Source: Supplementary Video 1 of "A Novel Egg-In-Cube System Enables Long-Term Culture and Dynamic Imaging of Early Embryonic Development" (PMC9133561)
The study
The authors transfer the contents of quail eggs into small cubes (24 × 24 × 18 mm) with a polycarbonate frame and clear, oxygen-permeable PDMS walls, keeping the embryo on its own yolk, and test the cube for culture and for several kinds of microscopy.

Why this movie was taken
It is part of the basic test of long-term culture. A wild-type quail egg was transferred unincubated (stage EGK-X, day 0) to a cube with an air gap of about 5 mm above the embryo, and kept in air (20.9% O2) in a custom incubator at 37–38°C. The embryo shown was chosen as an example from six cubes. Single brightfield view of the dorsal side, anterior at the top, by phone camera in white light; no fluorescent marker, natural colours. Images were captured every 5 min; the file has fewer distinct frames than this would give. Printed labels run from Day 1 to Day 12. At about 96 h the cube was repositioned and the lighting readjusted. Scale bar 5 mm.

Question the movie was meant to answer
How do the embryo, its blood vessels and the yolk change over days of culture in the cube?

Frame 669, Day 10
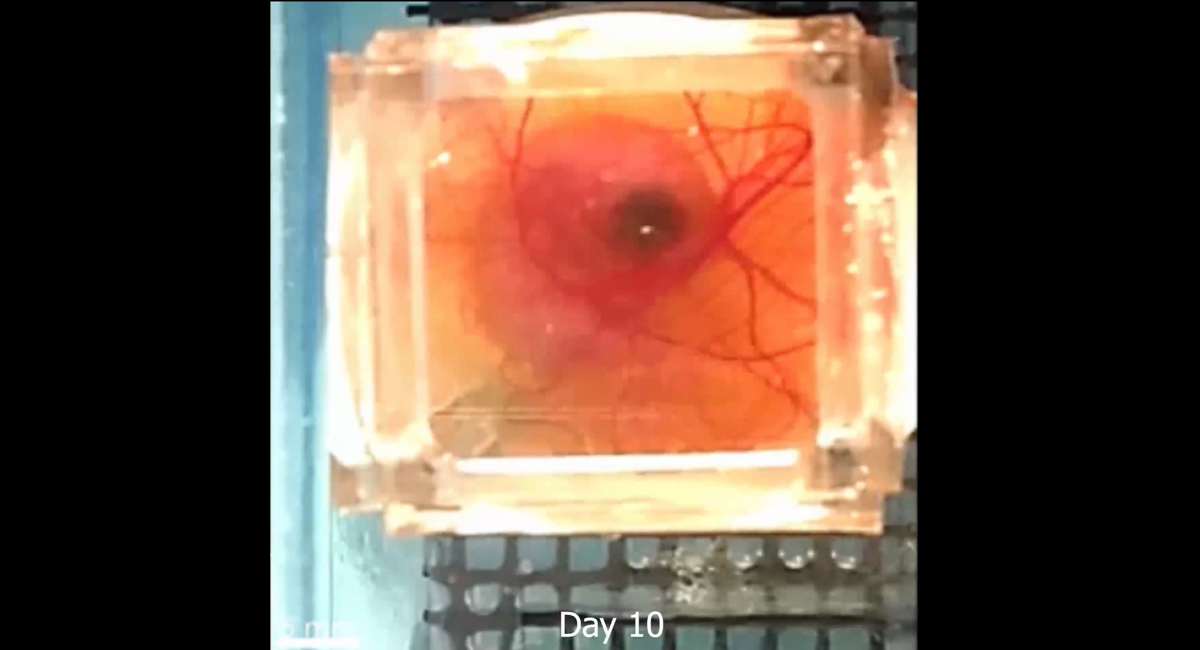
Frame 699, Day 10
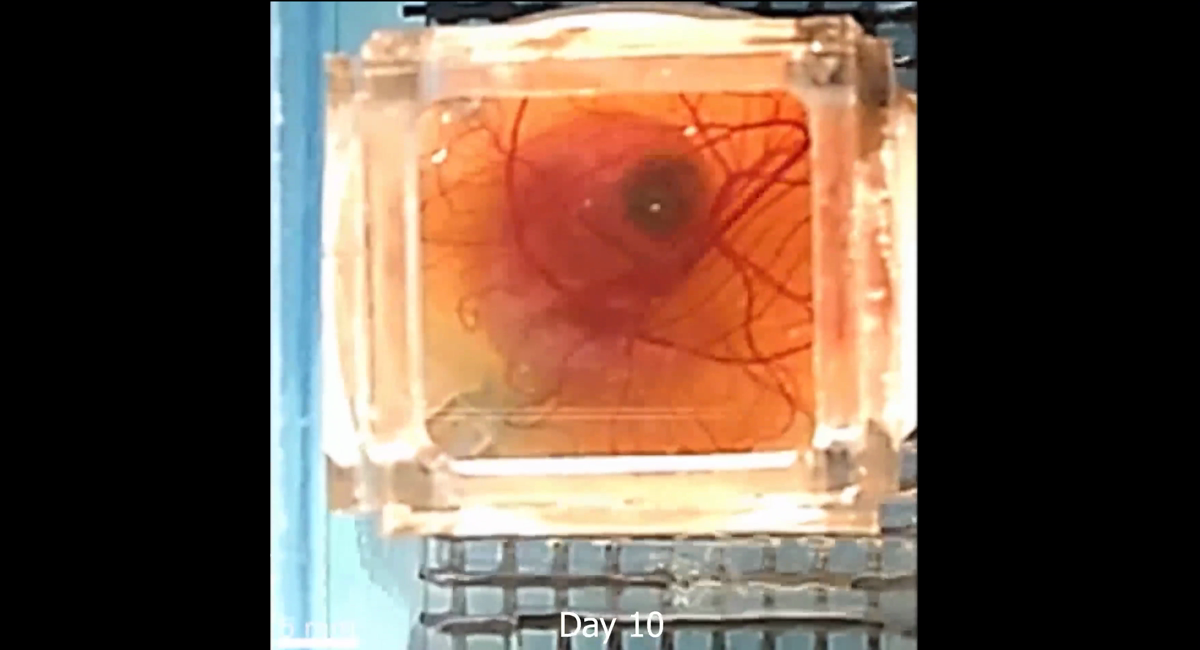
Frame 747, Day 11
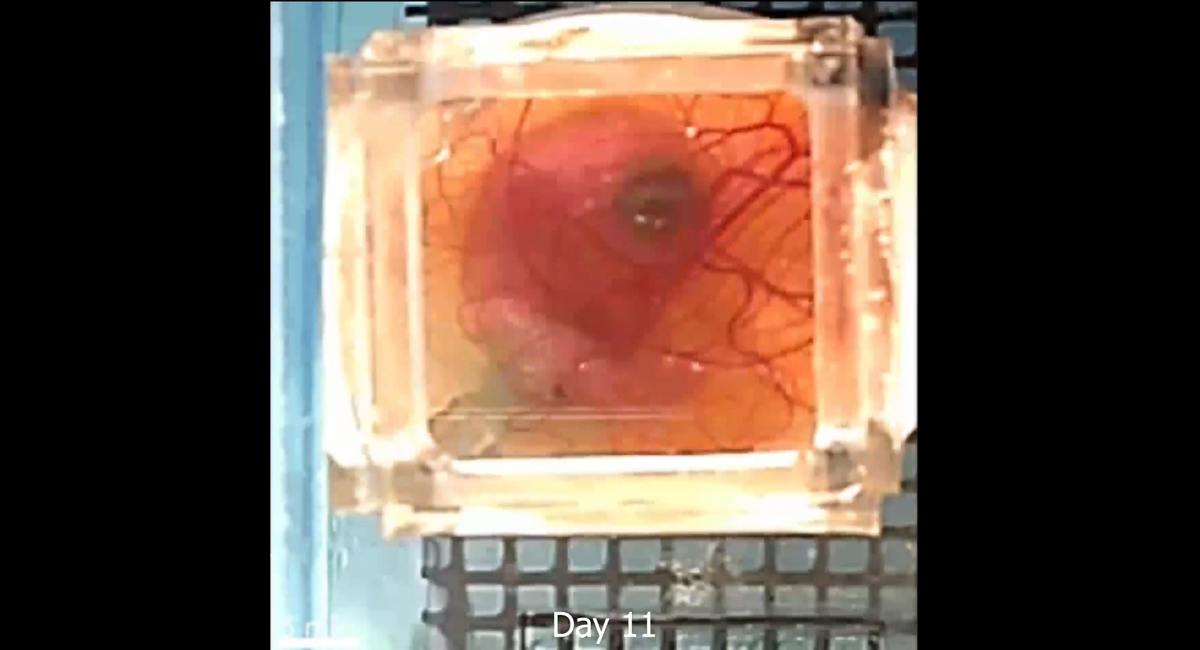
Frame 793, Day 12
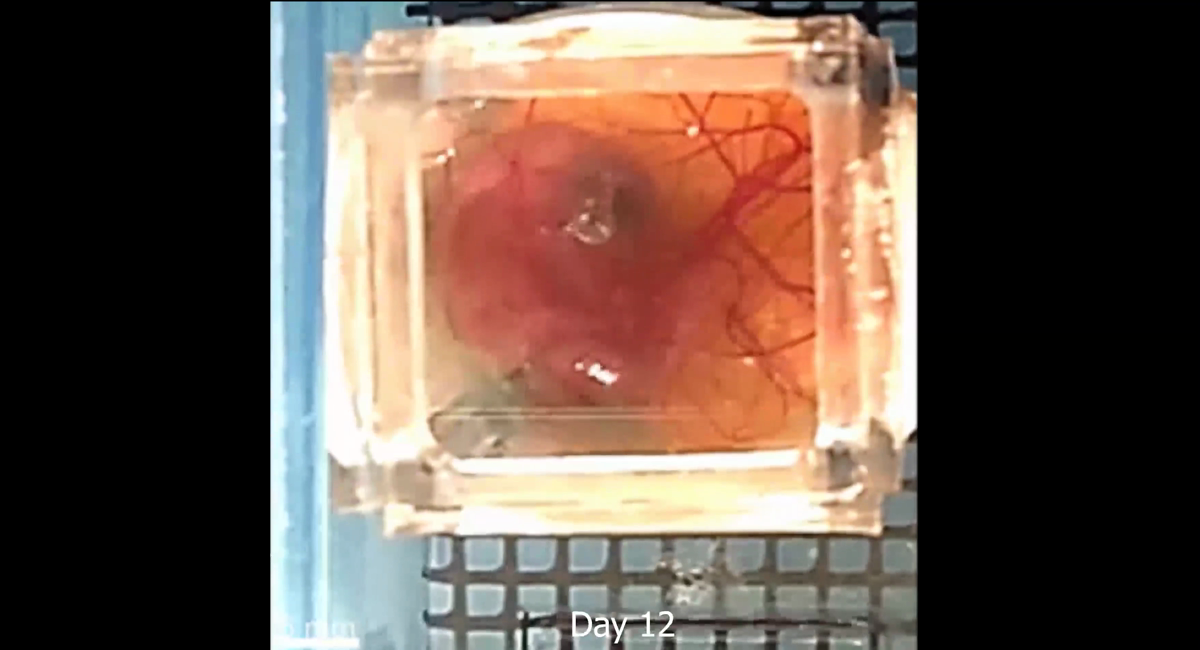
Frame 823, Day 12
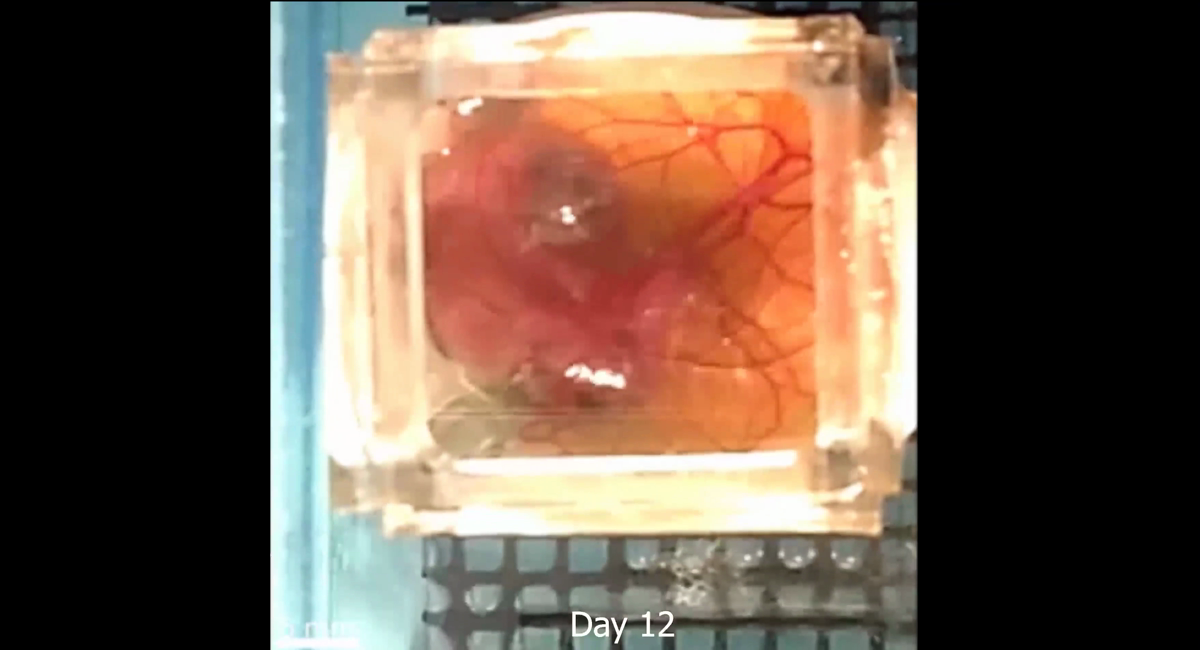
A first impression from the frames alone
Reversing body swings give way to one-way drift toward one wall. Seen: up to Day 11 the eye swings out and back, sometimes by 2 mm or more. From later on Day 11 it moves almost only away from the thick trunk, and the body ends against the opposite wall. Known: at this age bird embryos move intermittently, by their own muscles and by amnion contractions. Inference: the change could mark crowding, failing motility, loss of amniotic fluid, or a dead or dying body settling passively. The cube lacks shell calcium, so late decline is plausible. If it generalises, loss of reversals could be a cheap viability readout from ordinary time-lapse.

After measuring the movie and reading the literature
Dying quail embryo stops swinging and slumps sideways
In this one time-lapsed quail embryo the back-and-forth swings stop late on Day 11, and over the last 23 hours or so its head shifts a few millimetres to one wall; the authors say it died at the end, so a failing body slumping is the likeliest, but unproven, reading.

What cannot be tested comes first: one embryo, no heartbeat or blood-flow record, no 5-minute originals, and no other movie of this age (0 of 2 opened). The cause of what follows is therefore inferred.

What is seen agrees with the first reader. With the cube registered, the eye swings back and forth through Days 9 to 11. In frames 711-751, 13 of 20 steps exceed 10 pixels, yet net travel is 3% of the path. In the last 36 steps (751-823, about 23 h) 2 of 36 exceed 10 pixels, no reversal involves steps above 8 pixels, and net travel is nearly half the path. No earlier window of that length comes close, although the 60 windows overlap and amount to fewer than two independent ones. Centres read by eye go from x about 650 to 572, 4.7 mm by the printed bar or 3.4 mm with the cube as ruler. It is not a smooth creep: the head is nearly still until 767, jumps at 769 and 787, and briefly returns 6-8 pixels between them.

Tilt and camera drift are excluded. The wall and a lid speck stay within two pixels and the right-hand vessels hold until the last frame, where one match is doubtful, while the looped trunk is drawn straight.

The source largely supplies the meaning. Its legend says vessels lose colour and the embryo dies at the end; its text says the yolk contracts and vessels malfunction after 11.25 days. I think active movement failed and the body then slumped (about 70%). The abrupt steps count against a purely passive slump. Fluid loss or yolk contraction may help: glints rise, but mainly after the swings stop and partly with a lighting change. Crowding is unlikely, since swings were largest just before they ended. Calcium is untested.

As a viability readout it is weak. Around frames 655-687 the eye was almost as quiet for 10 h or more, partly after lid fogging, and then swung again. Only length and net shift set the final episode apart.

Novelty is low. The source reports the death and Fig. 1A shows the displaced head, though the passages read do not describe movement; Figs S2, S3 and S6 add nothing on it. Loss of movement is already a death criterion in shell-free chick culture, PMC13416658. What is left is a hint, from one embryo, that swings fade some 15-17 h before the paper dates the decline. It needs the other five cubes and heartbeat checks.

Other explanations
1. Fluid loss or redistribution, or yolk contraction, moves or strands the body, alive or dead. About 17% as main cause, and it may contribute. For: glint pixels over the body rise from a mean 0.12% (691-751) to 0.28% (787-797) and 0.42% (797-823); authors report yolk contraction. Against: glints average only 0.14% in 751-769, after the swings had stopped; the rise after 797 overlaps a lighting change. Fluid was not measured.
2. Crowding of a living body. About 5%. For: the body fills the left side. Against: swings were largest in 711-751, just before stopping.
3. A long rest in a living embryo. About 7%. For: frames 655-687 had median step 3.3 px and no reversal >8 px, with x moving little, for about 10 h; the darkest tracker has no step >15 px over 641-689, about 15 h, though the lid was fogged at its start. Swings then resumed. Against: the last episode lasted 23 h, had large net shift and ended in reported death.
4. Tilt, camera drift or a frozen codec. Under 1%: wall and lid speck stay put while head and body change.
5. Calcium shortage: untested; staging was only HH35.

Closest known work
PMC13416658 (opened), nearest: shell-free chick culture where death is scored by absent heartbeat or circulation, 'loss of embryonic movement', whitening and vascular regression. Same: lost movement is already a death criterion. Different: chick, visual checks at set times, no tracking, no body shift. Left as new: only a measured swing-to-drift time course in one quail embryo.
PMC9133561 (source, opened): same embryo and its death; movement not measured.
PMC3574849 (opened): chick embryo motion in ovo treated as an imaging artefact and suppressed by cooling.
Search results only, not opened: PMC4359160 (egg-in-cube design), PMC9150135 (culture review), PMC11157058 (ostrich motion signals), PMC6158208 (chick movement and tendon).

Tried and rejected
Darkest-point tracker: loses the eye once glints appear; kept only as a cross-check. Dense optical flow: stopped at frame 803; agrees on leftward head movement, not used for numbers. Left-edge detector: pinned at the window edge. Vessel colour as a death clock: confounded by brightness after about 797. Second lid speck near the eye: match failed at 797-815 because of glints. My earlier wording 'slow leftward creep' was narrowed after a check showed abrupt steps.

